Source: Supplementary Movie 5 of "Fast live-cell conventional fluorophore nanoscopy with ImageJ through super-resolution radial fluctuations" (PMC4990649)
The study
The authors present SRRF, an analysis that computes one higher-resolution image from a short burst of ordinary fluorescence camera frames, and test it on simulated data, fixed cells and living cells.

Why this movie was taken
It is a live-cell test on actin in Jurkat T cells (a human T cell line) transfected with LifeAct-GFP, which labels actin; brighter means more signal. The cells are dropped onto a coverslip coated with anti-CD3 antibody, which engages the T cell receptor and imitates the contact called an immunological synapse. Imaging is by TIRF, which shows only the layer close to the glass. Left panel: TIRF, each frame the average of 100 raw frames. Right panel: SRRF rendering of the same 100 frames. Raw images were taken at 100 per second, giving one movie frame per second; the printed clock runs from 0 to 199 s. Intensities were normalized for display. Scale bar 5 µm.

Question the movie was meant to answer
How do the cell's contact with the coated glass and its actin look over time, and what can be seen in each of the two panels?

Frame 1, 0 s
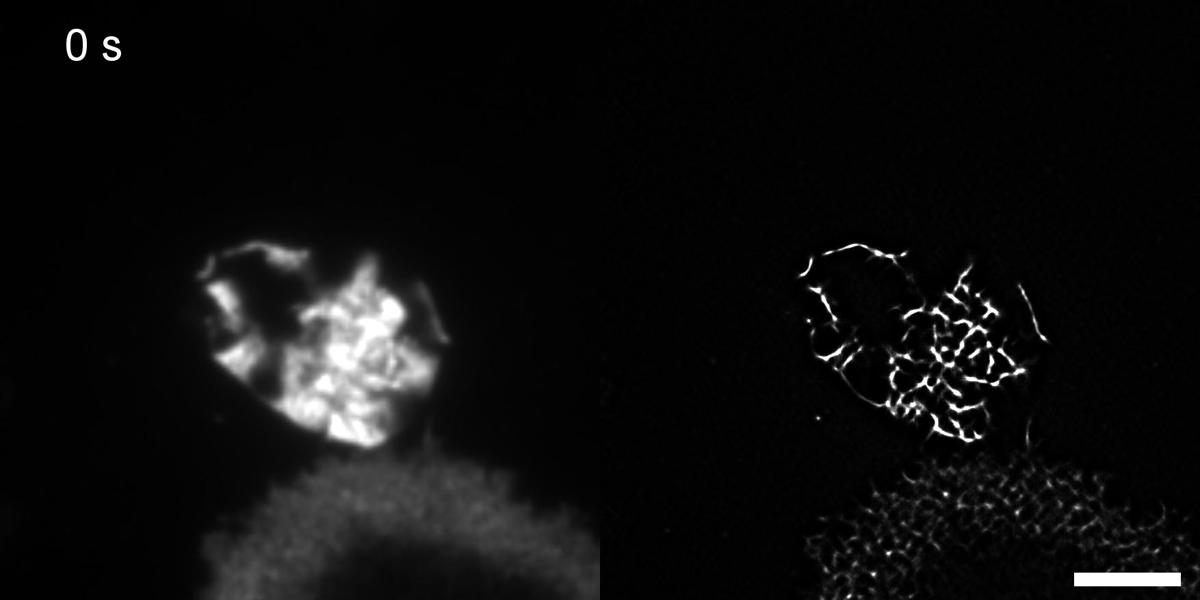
Jurkat T cells are meeting glass that poses as an antigen-presenting cell: anti-CD3 engages the T cell receptor complex, and in T cells generally this signalling drives Arp2/3-dependent branched actin at the margin, which pushes the membrane outward while the network flows inward and thins at the centre. LifeAct-GFP reports F-actin, and TIRF restricts it to the cortex near the glass, so the movie tests how the contact and its actin remodel over about three minutes.

Two cells appear to be at different stages. The upper cell has an incomplete, irregular footprint, roughly 10 µm across: a dense actin patch on one side, and thin arcs and separate patches outlining an otherwise dark region. That region may be membrane not yet close to the glass, or contact with little actin; one frame cannot decide. The lower, partly cropped cell has a broad, dimmer actin band with a ragged edge around a depleted interior, the layout of a spread synapse, so it probably landed earlier. Its dimness could reflect lower LifeAct expression as well as less actin.

SRRF resolves the upper cell's blurred patch into a coarse mesh and the lower cell's band into a finer one. These strands are probably bundles or dense network ridges rather than single filaments, and dense regions may be rendered artificially sharp.

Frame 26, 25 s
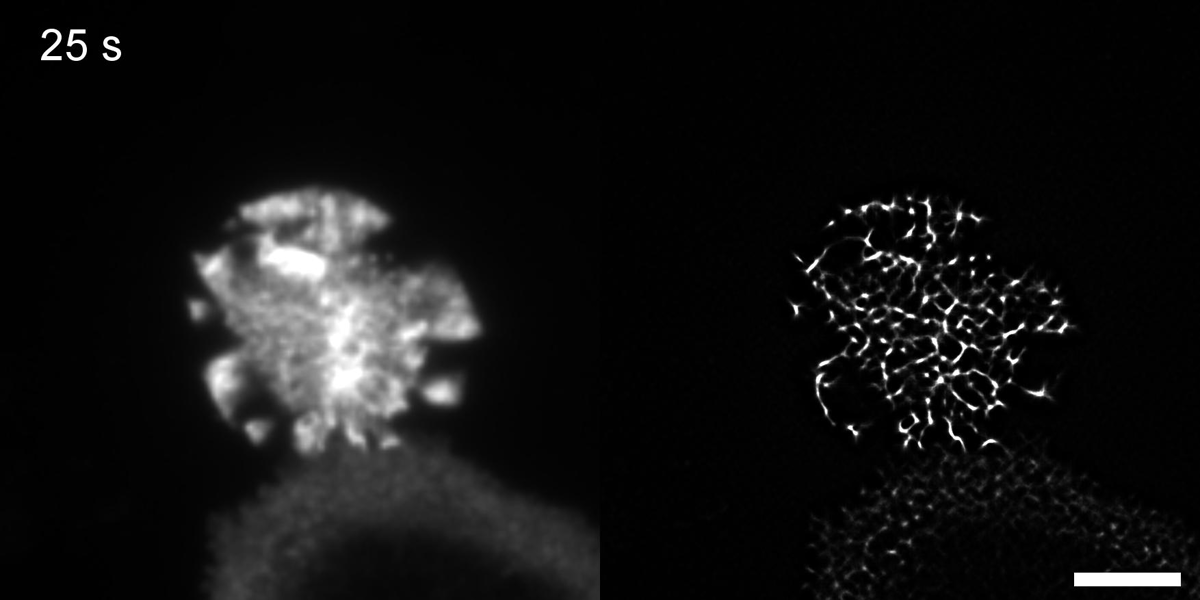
The upper T cell is actively spreading on the anti-CD3 glass, by contact that advances in front and fills in behind. Its free margin, away from the neighbour, moves out by about 2.5 µm, roughly 0.1 µm/s, while the side facing the neighbour barely advances. The thin arc on the far flank broadens into a lobe by 8 s, and the large dark region fills with actin mostly between 12 and 21 s. Rim first, interior second suggests an arched lamella touching down at its tip and then settling into TIRF range, though new polymerisation could contribute. Protrusion is probably Arp2/3-driven. New dark gaps isolate marginal patches, so contact remains uneven and some edge regions probably lift or fold. A bright bar behind the new front, distinct from 17 s, shifts outward with it and may be a membrane fold or actin bundle.

SRRF shows mesh extending across the filled area, while TIRF better conveys the continuous haze and bright bar. The lower cell keeps its band and depleted centre, consistent with having spread earlier. Its fringe of short spikes shrinks to fine serrations by 25 s, so its margin is settling.

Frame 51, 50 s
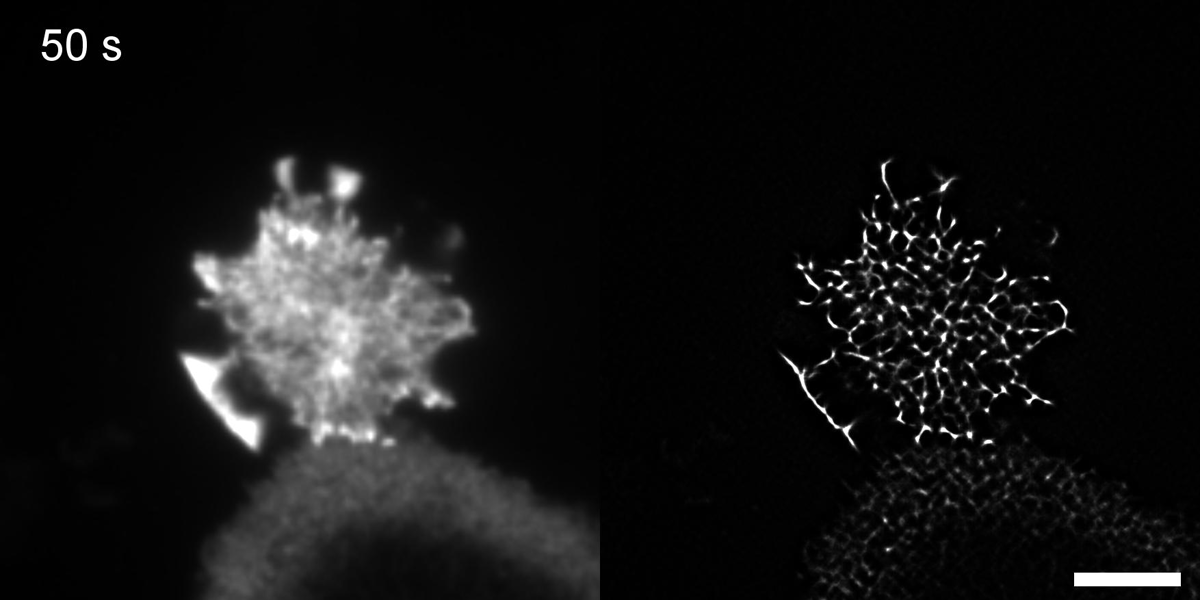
The upper T cell's actin network now slides inward as broad spreading gives way to patchy probing. Strands in the core and the far-flank lobe drift toward the centre at roughly 0.05-0.1 µm/s, close to the earlier speed of advance, so assembly at much of the margin probably no longer outruns retrograde flow. Jurkat cells on anti-CD3 glass show such flow, fastest at the edge (PMC4956410). Core actin also falls by nearly 30% relative to the neighbouring cell, so the network is thinning.

The leading lobe narrows by 33-38 s and ends as two small tips about 1.5 µm farther out. The far-flank lobe frays into finger-like ridges around 38 s, with a hole bordered by a thin arc that has nearly faded by 50 s. TIRF cannot separate lifting from retraction, but arcs persisting beyond dark gaps favour lifted or ruffling membrane. Where the free side meets the neighbour, a rim encloses a gap, brightens at two corners from about 35 s, then fills between them into a wedge about 6 µm long. Both corners move outward by about 1 µm, so this edge is still protruding. The bar behind the front moves outward too, against the flow, while breaking into foci; this suits a fold carried forward with the lamella.

SRRF traces the arcs clearly but reduces the broad wedge to a thin line. The lower cell keeps its layout as its edge smooths further.

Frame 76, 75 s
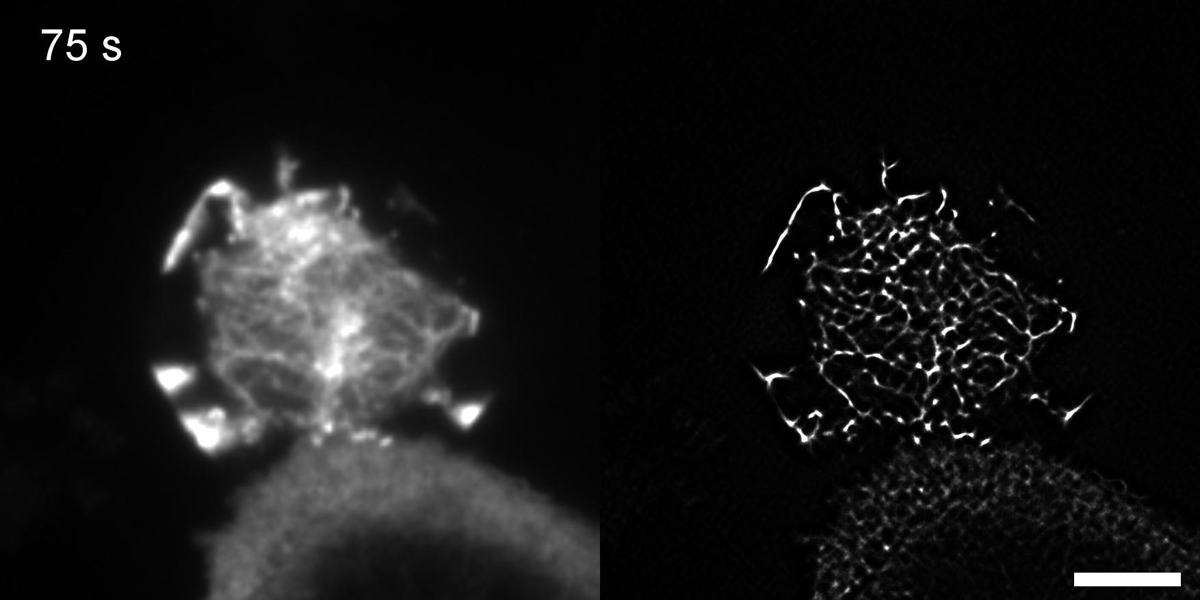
The upper T cell renews contact at its margin while its core actin thins into a more open, cable-like network. Thin arcs appear beyond both shoulders of the leading side by 67 s. One has nearly faded by 75 s, while the other lengthens in about 8 s into a hooked rim roughly 5 µm along its straight part and joins the core. Lengthening that fast suggests an overhanging lamella edge touching down, rather than polymerization alone. The two front tips go in turn, and a new patch brightens near the neighbour from about 64 s.

The lower wedge splits by about 56-58 s into two patches at its former ends, so contact between them was transient. Both patches keep creeping outward, the one farther from the neighbour by about 1 µm, so they travel with the edge rather than pin it. Later, actin links the patch nearer the neighbour to the core, and curved strands fill part of the gap.

In the core, actin drops by more than a third relative to the neighbouring cell, and haze gives way to long strands, some radiating from bright central foci, perhaps because branched actin disassembles or myosin II gathers it into bundles. SRRF shows these strands as longer lines but loses the foci's breadth. The inward drift is now weak in the core but persists in the far-flank lobe. The lower cell holds its band, and its edge is now smooth.

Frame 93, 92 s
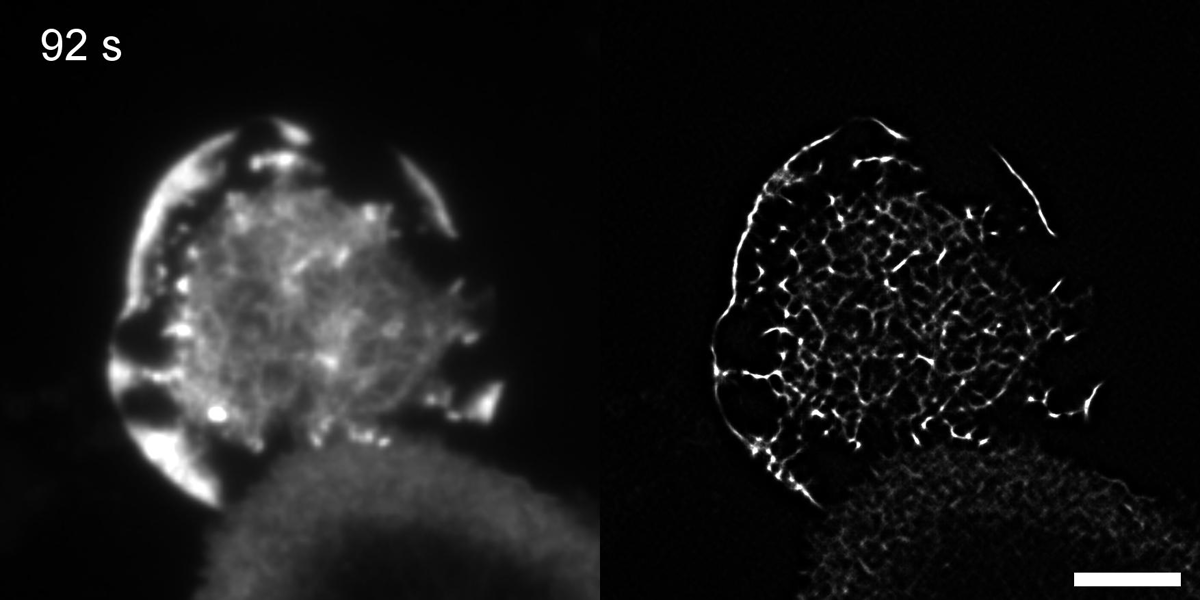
The upper T cell launches a second wave of spreading: its scattered marginal contacts join into one advancing lamellar rim. The hooked rim extends toward the neighbour, the two lower patches are linked by 81 s, and the arcs meet by about 89 s, giving a curved edge over 20 µm long. Parts move outward about 2 µm in 17 s, near the earlier 0.1 µm/s, and the front tips widen into its end. Such sustained advance of bright actin suggests polymerization, probably Arp2/3-driven, as well as touchdown.

Dark pockets separate rim from core, crossed by a radial bridge and later dotted with small foci, so the lamella probably still arches behind its edge. The far-shoulder arc fades, then returns from 86 s, while the far-flank lobe frays. The rim outshines the core more and more, but the core stays level with the neighbouring cell, so actin is being gained at the rim while the core's earlier thinning has stopped. The core's long cables give way to shorter mesh.

SRRF sharpens the rim's continuity but hides its breadth. The lower cell keeps its layout.

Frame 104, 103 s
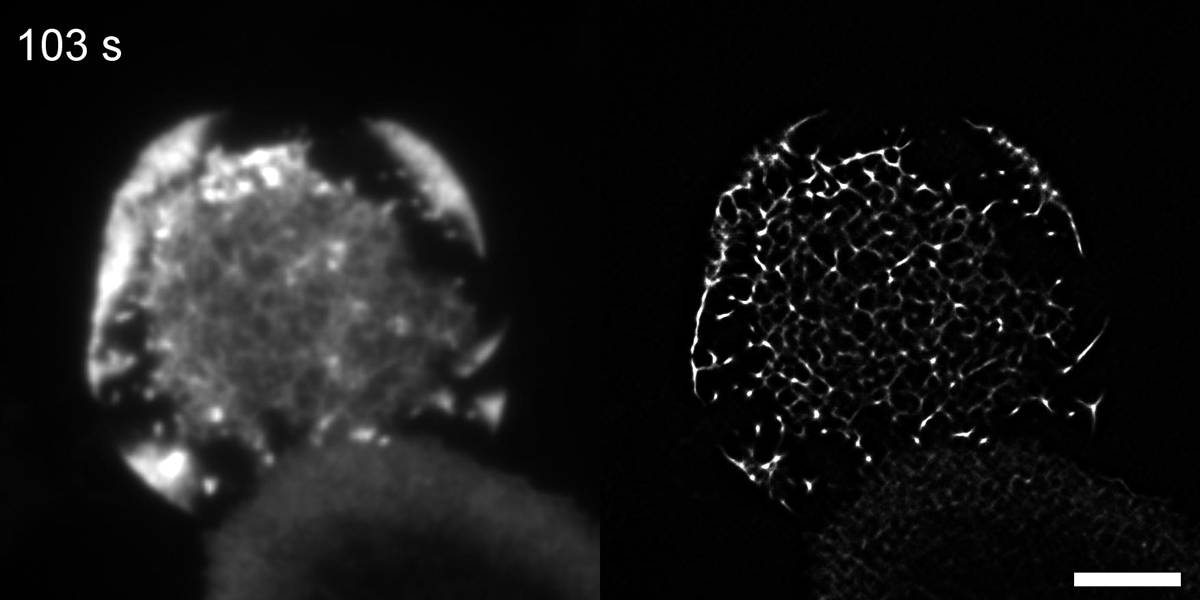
The upper T cell carries on its second spreading wave and now attaches the space behind the rim. The free-side rim moves out about 1.3 µm in 11 s, close to its earlier speed, while small actin foci in the dark pocket multiply, become strands by about 98 s, and join rim to core by 103 s. Filling from scattered foci supports an arched lamella touching down at points, with actin probably assembling around them.

At the front, the outer tip fades by about 98 s as the patch behind it merges with the core; ring-like clusters then brighten at that margin, perhaps folded membrane or dense branched actin. The far-shoulder arc roughly doubles in length and thickens while moving outward, but its pocket stays mostly dark. Near the neighbour, contact fails: the radial bridge and linking rim are lost by 96 s, and the lower wedge shrinks.

The core's bright bar fades into a more even mesh. SRRF reduces the broad lamellae to outlines and beads. The lower cell keeps its layout.

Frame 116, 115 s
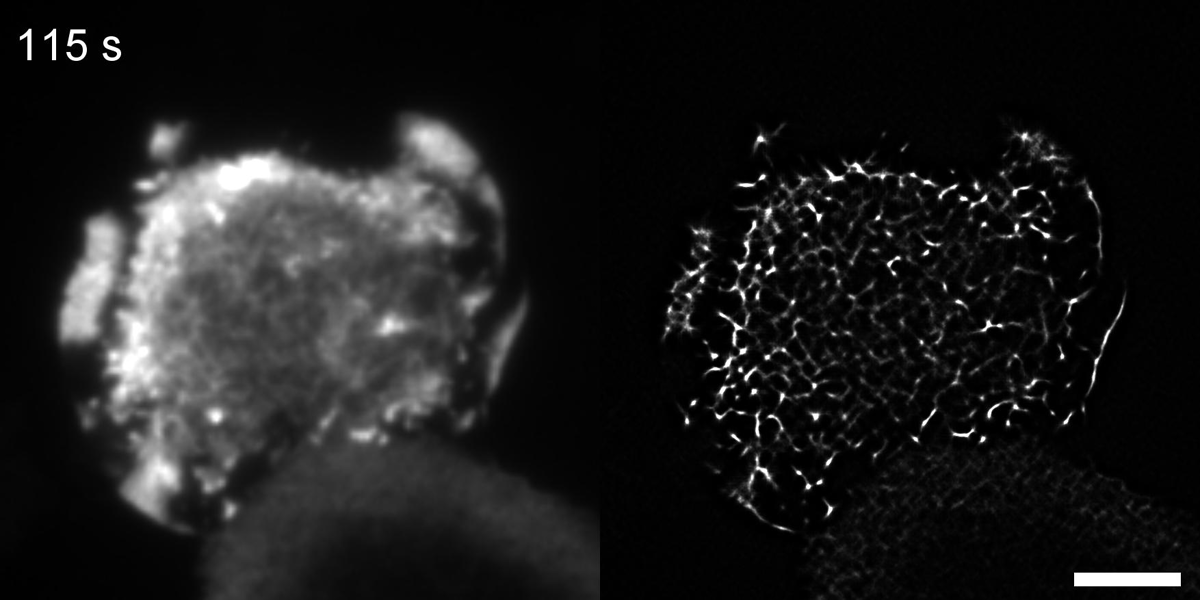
The upper T cell consolidates its contact into a bright actin band along the front and free side, around a dimmer, meshed centre. This begins to resemble the ring-and-centre layout of a T cell synapse, probably with Arp2/3-branched actin concentrated in the band. The foci behind the free-side rim merge into the core by about 111 s, moving its attached margin outward, and fine spikes, probably filopodia, project from the front.

The outer rim advances about 1.4 µm in 12 s but breaks apart: its front tip separates by 109 s and shrinks, and a dark gap isolates the remaining patch by 113-115 s. Because that gap opens partly over glass the rim covered earlier, the lamella probably makes travelling contact; the new attachments secured the core margin rather than the rim.

Behind the far shoulder, the half of the pocket nearest the front fills between about 108 and 112 s, while the rest stays dark. Actin appears across nearly 2 µm in some 4 s, several times faster than any rim advances, which favours membrane settling onto the glass with actin already in it. A second thin arc sweeps out beyond the far flank, and strands rejoin the lower wedge to the core. SRRF shows the broad band as short strands and beads. The lower cell holds steady.

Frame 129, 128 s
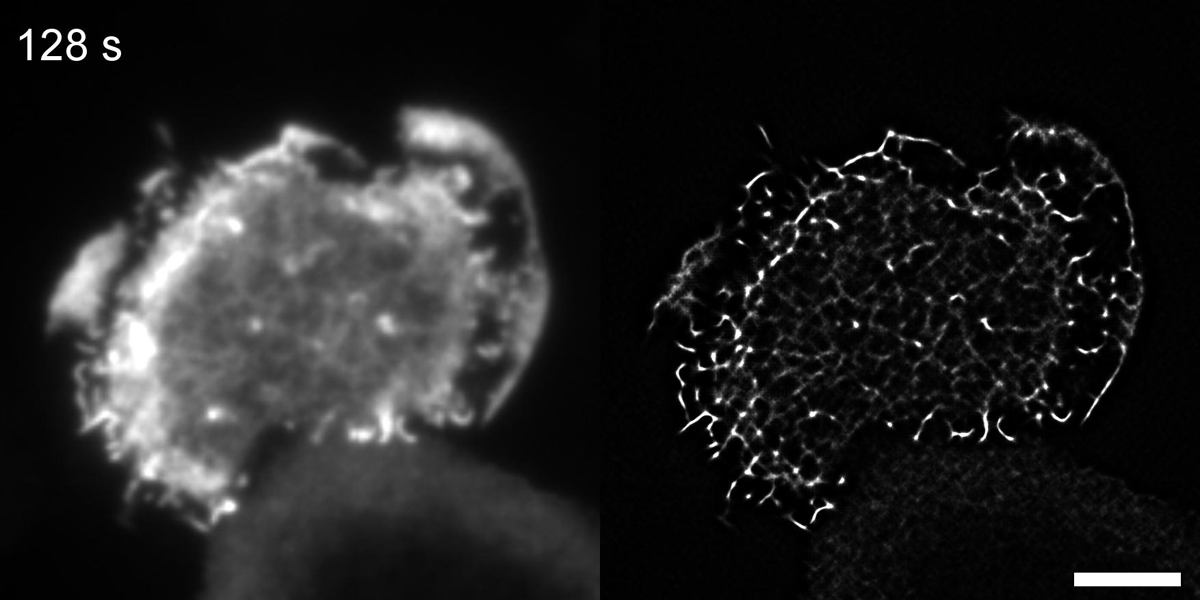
The upper T cell renews protrusion at its far shoulder and front while the actin band around its centre tightens. The two far-shoulder arcs meet by about 124 s and become one smooth rim, some 15 µm or more long, that moves out roughly 1.2 µm in 13 s, again near 0.1 µm/s. A dark pocket reopens behind it, now dotted with short strands linking rim to core. This repeats the free side's earlier sequence, so arching and point-by-point touchdown is probably this cell's general way of spreading.

At the front, small loops at 119 s, probably tiny ruffles, give way to a peak that sends a thin arc toward the far shoulder by 128 s. The free-side band narrows and smooths, perhaps as actin is swept inward or bundled by myosin II. Its outer patch stays detached and shrinks, the lower wedge merges with the core, and curved finger-like ridges fringe the margin between them.

SRRF resolves these ridges well but thins the band. The lower cell is unchanged.

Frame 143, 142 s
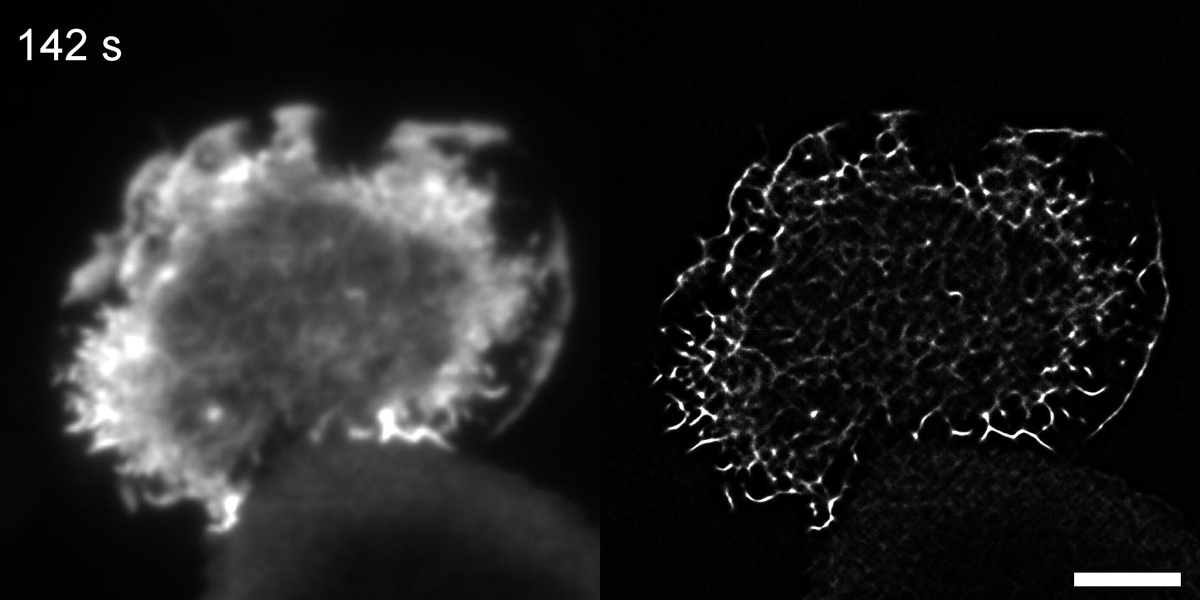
The upper T cell closes its actin band into a nearly complete ring, now along the far shoulder as well. The foci and strands behind that shoulder's rim multiply, merge by about 140 s and carry the core margin out by up to about 2 µm. The rim advances only about 1 µm, then thins and breaks at its front corner. As on the free side, the new contact secures the core margin better than the rim, probably with Arp2/3-branched actin assembling at the touchdown sites.

The ring brightens relative to the centre, though the centre stays level with the neighbouring cell, so the layout sharpens by actin gained outside rather than by clearing inside; two central foci do fade. Facing the neighbour, separate bright spots join into a zigzag bar that doubles in length to nearly 4 µm, so this blocked margin accumulates actin without advancing, perhaps as a fold or a cell-cell contact. At the front, the thin arc reaches the far shoulder by about 135 s, then is lost, leaving a cleft beside a flared protrusion, so bridging failed there. New loops along the free side rejoin the outer patch. The narrow free-side bar dissolves into a broader band, so the tightening I noted was transient.

SRRF shows the ring as short strands and loops. The lower cell holds steady.

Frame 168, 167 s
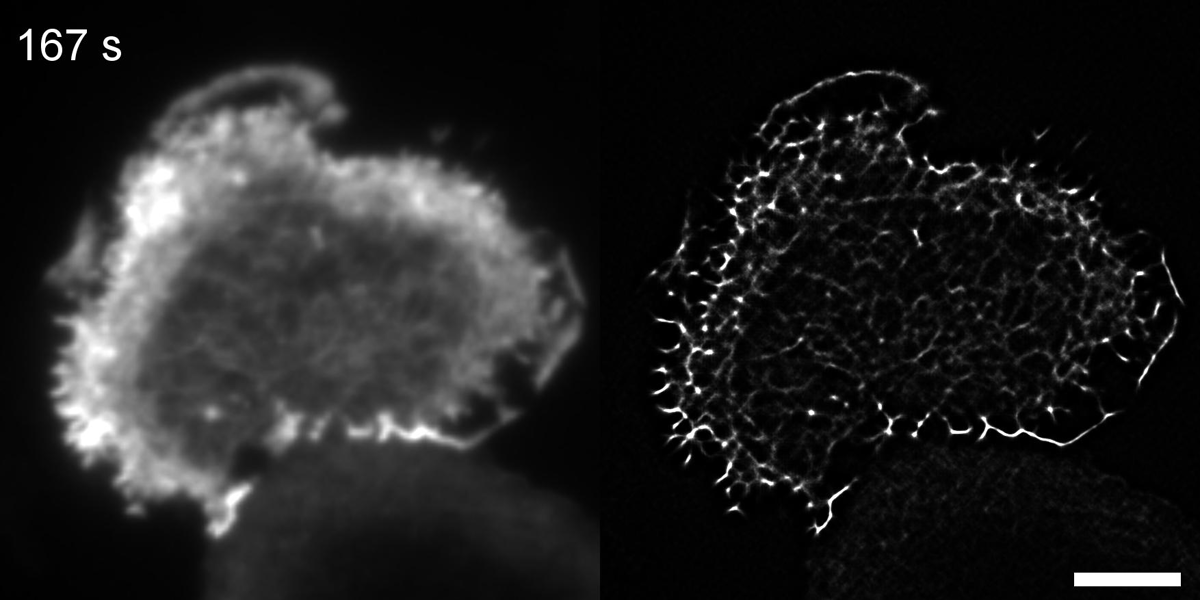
The upper T cell now consolidates an actin ring while the lamella beyond it keeps failing and restarting. The band is continuous along the free side, front and far shoulder around a dimmer centre, with a sharper inner border, so the ring-and-centre layout is clear. Within the band, strands on the far side drift inward only weakly and little net drift shows along the free side, so the inward flow seen early in the movie has not become a uniform feature of this ring. Arp2/3-driven assembly outside probably maintains it, with disassembly or slow flow inside.

On the free side, loops and the outer patch join into one smooth rim by about 154 s. A dark gap then widens and most of the rim vanishes by 167 s, leaving one fragment, while the band behind stays attached, again favouring lifting or retraction of the unsupported edge. The front advances nearly 2 µm, fastest after 150 s at about 0.1 µm/s, as its flared tip spreads into a hooked arc over a new pocket. The far shoulder loses its outer edge, and the cleft narrows. The bar beside the neighbour lengthens to over 5 µm, and the rim farther round becomes angular and meets it.

Faint curved strands just inside the front band, most distinct in SRRF, could be actomyosin arcs. The lower cell is unchanged.

